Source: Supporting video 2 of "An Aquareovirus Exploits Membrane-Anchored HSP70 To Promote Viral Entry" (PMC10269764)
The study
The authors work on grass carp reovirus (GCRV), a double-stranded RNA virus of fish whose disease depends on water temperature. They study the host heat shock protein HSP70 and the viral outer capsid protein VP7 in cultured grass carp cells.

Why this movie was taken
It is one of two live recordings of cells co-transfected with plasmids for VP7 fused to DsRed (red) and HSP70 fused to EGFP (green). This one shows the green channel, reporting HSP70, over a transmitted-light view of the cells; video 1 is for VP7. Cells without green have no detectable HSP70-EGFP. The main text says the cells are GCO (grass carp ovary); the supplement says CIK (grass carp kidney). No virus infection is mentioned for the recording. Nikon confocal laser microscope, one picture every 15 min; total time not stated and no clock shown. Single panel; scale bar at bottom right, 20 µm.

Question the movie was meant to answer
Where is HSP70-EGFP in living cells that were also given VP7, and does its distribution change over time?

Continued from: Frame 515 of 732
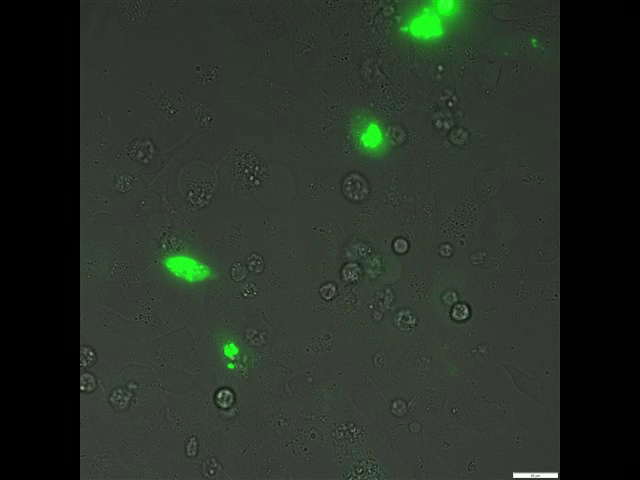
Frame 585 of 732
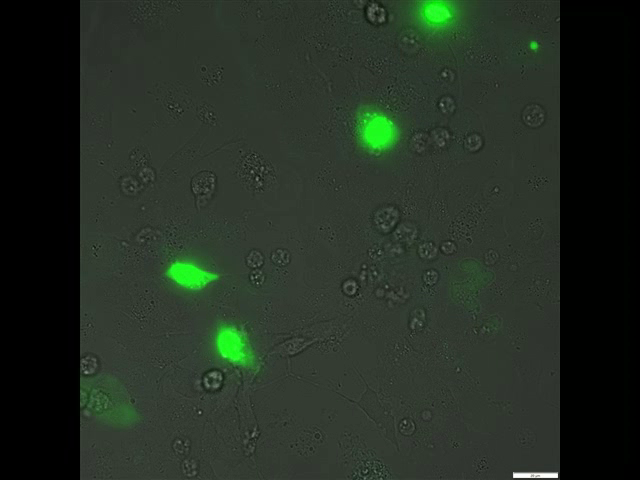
HSP70-EGFP clusters are growing into single masses while the soluble pool rises around them. Below the left-of-centre spindle, the lobed clump absorbs its satellite by mid-interval, then enlarges gradually to about 12 by 17 µm as diffuse signal fills the cell. The former ring likewise expands from about 9 to 15 µm, with small puncta left in its diffuse margin. Continued synthesis feeding both pools fits, though saturation hides whether these masses are clusters or bright, thick cytoplasm.

The last uppermost clustered cell turns solid midway, then contracts into a near-sphere; its flooded neighbour disappears earlier, by lysis or leaving view. The far upper-right puncta become one compact spot, while the spindle keeps pulling on its ends.

Two flat cells, at the lower-left edge and right of centre, newly gain smooth signal, so expression can begin late and diffuse. Late on, unlabelled cells near the lower clustered cell show narrow bodies and branching processes, probably retraction as the monolayer loosens.

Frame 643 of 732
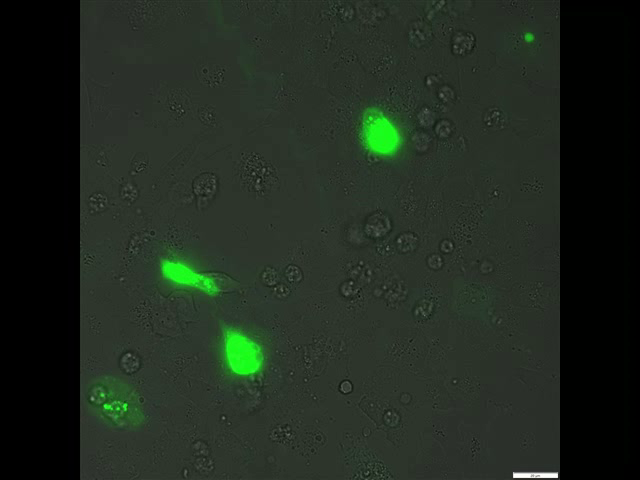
HSP70-EGFP is clustering anew in the lower-left cell, smooth until now. Small puncta appear early, multiply across the cell, then gather into a compact group beside its granular centre while the diffuse pool remains. That sequence fits inward transport of aggregates or lysosomes, perhaps along microtubules as in other cells' aggresomes, and a focus shift would not explain the gathering. Weak HSP70-EGFP expression is evidently enough for clustering. VP7 in this cell is bright and already mottled before the first HSP70-EGFP puncta, and many of those puncta coincide with VP7 spots, so chaperone probably joins VP7 clusters here too.

In the two cells with large central masses, bright signal expands into the margins. The lower becomes a smooth, saturated teardrop, so its mass may have dispersed, but saturation could hide it. The left-of-centre spindle stretches from about 23 to 29 µm, and its narrowing end reveals spots and holes, evidence that saturation was masking structure there.

The uppermost flooded cell dims, turns granular and then disappears, consistent with leakage followed by rupture or with drifting out of view. The flat cell right of centre fades without clustering, while the far upper-right spot persists.

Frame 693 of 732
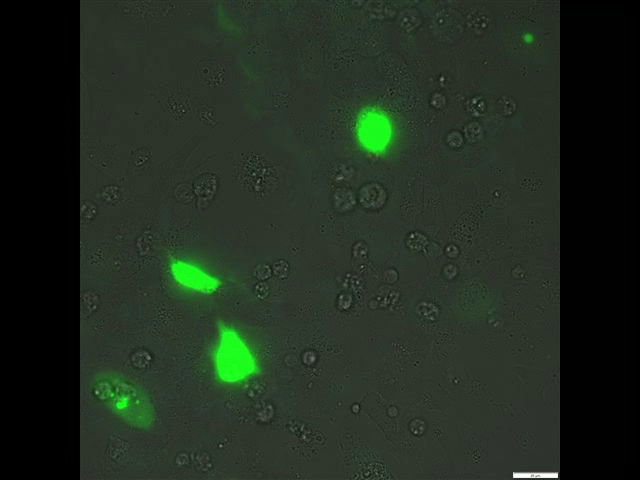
The lower-left cell is consolidating its HSP70-EGFP clusters without flooding. Its scattered puncta first gather into a few spots beside the granular bodies, then mostly into one lobed clump with small satellites, while the diffuse pool persists and the cell narrows. Coalescence fits better than dissolution, and a soluble pool evidently coexists with clusters for many views. The two granular bodies resemble the loose rounded cells nearby, so the "granular centre" I described may be overlying or engulfed neighbours rather than its own organelles.

The three saturated cells remain intact but reshape differently. The lower teardrop spreads into an angular body, probably pulling on renewed or remaining adhesions. The uppermost becomes a smoother oval, and the spindle shortens from about 29 to 26 µm as its spots and holes disappear late, so compaction has probably masked them again.

A thin process near the upper left gains faint signal, suggesting late expression. The flat cell right of centre still shows weak signal, so its earlier fading was incomplete.

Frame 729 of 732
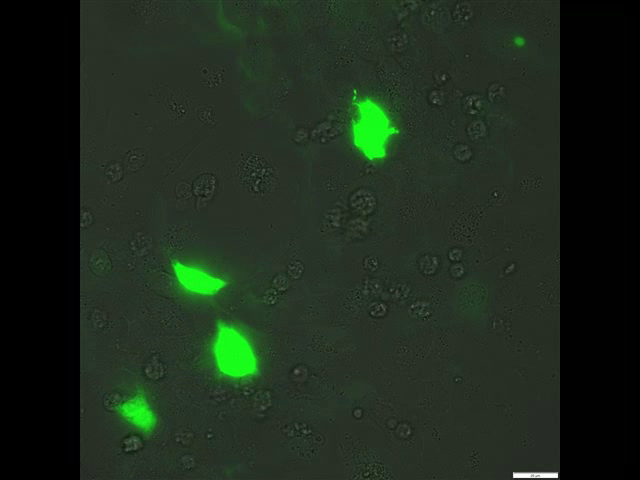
The lower-left cell now loses its HSP70-EGFP clump to the diffuse pool, so its consolidation was only a stage before flooding. The clump shrinks mid-interval and is gone one view later, leaving unsaturated, fairly even signal across a cell that is still broad and smooth-edged. Notches cut into its edges only in the next view, and then the cell contracts from about 36 to 20 µm and brightens. Cluster loss is therefore real here, not hidden by saturation, and it comes before retraction. VP7 in the same cell stays dense and granular throughout, so HSP70-EGFP leaves VP7 clusters that persist. The total HSP70-EGFP signal rises by only about a tenth in that step, which gives little sign of a burst of unquenched EGFP; release of chaperone now fits better than lysosomal rupture, though saturation of the earlier clump makes this uncertain. As the cell withdraws, one granular body is left outside its edge, supporting an overlying neighbour over its own organelles.

The uppermost cell abruptly sprouts spikes and small beads, then lengthens from about 20 to 27 µm while staying saturated. Renewed pulling on adhesions, or blebbing, fits, and its membrane is probably intact. The spindle and teardrop change little. A small cell at the left edge gains weak signal, again suggesting late expression.

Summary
HSP70 is an ATP-driven chaperone that binds unfolded proteins; here only its plasmid-made EGFP fusion is displayed. The file holds 145 distinct pictures, each shown for about five frames, so at one picture per 15 min it covers about 36 h. Video 1 shows VP7-DsRed in the same field, which lets the two be compared cell by cell.

Weak, diffuse expression at frame 1 (probably two touching cells) is followed by others throughout, while most cells stay negative. In many expressers HSP70-EGFP collects into puncta that coalesce into clumps (frames 45-255), sometimes from diffuse signal. From about frame 137 (7 h), clusters give way to whole-cell signal in one cell after another: the lower-right cell by 307, the central by 389, an uppermost cell by 433. The lower-left cell runs the sequence late: smooth at 585, puncta by 643, one clump by 693, diffuse by 729.

Flooded cells often contract and round, and several later lose their signal, probably through leakage or rupture; the central cell does so by 515, about 6 h after flooding. Many unlabelled cells also round. At 729 three saturated cells persist, so the sequence is neither synchronous nor uniformly lethal.

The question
Largely answered. HSP70-EGFP occurs as diffuse signal, as puncta or clumps, or as both, and its distribution changes within single cells. Frame 255 shows diffuse and clustered cells together; 255 against 389 shows the central clusters replaced by solid signal. Frames 693-729 give the best view of cluster loss, because the lower-left cell is unsaturated when its clump disappears. Elsewhere saturation may hide clusters.

Set against video 1, HSP70-EGFP puncta lie on VP7 clusters, and VP7 clusters become visible earlier, by roughly half an hour to several hours. Cells with diffuse VP7 have diffuse HSP70-EGFP. Bleed-through is unlikely, since cells saturated for VP7 can show almost no HSP70-EGFP signal. The overlap is not permanent: VP7 stays clustered when HSP70-EGFP turns diffuse, and stays behind when it leaks out.

The compartment remains unknown: no nuclear, lysosomal or aggregate marker is shown. Nor is there an HSP70-only or DsRed-only control. Tetrameric DsRed can aggregate by itself [PMC5342341], so VP7 cannot be credited with attracting HSP70.

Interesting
1. HSP70-EGFP appears on VP7 clusters and later leaves them while VP7 stays clumped (frames 171-177, 217-221, 707-713), sometimes before the cell contracts. In human cells HSP70 extracts proteins from aggregates [PMC8384840], but these clusters do not visibly shrink. I am fairly sure of the order in these cells, unsure of the cause: release of chaperone, or rupture of a compartment that frees EGFP but not aggregated DsRed. Test with monomeric tags, DsRed alone, a substrate-binding mutant of HSP70, a galectin-3 reporter and FRAP, at unsaturated exposure.

2. Dying cells lose HSP70-EGFP and keep VP7 (left sphere by 311, lower-border cell at 429-433, central cell at 503-515), and cell bodies can stay bright when their tails or necks lose signal (frames 377-389, 449-469). The soluble pool probably escapes through a failing membrane, and bodies may seal off from failing processes. Confident of the first, moderately sure of the second. Test with a membrane dye, an impermeant DNA dye and z-stacks.

3. Cells without detectable HSP70-EGFP also round and sometimes blister (frames 405, 515), and some of these show no VP7 either. Transfection, light or culture stress, or signals from dying neighbours, could be injuring them. I am confident of the rounding, not its cause. Test with untransfected, mock-transfected, single-plasmid and unilluminated controls, plus a caspase reporter.

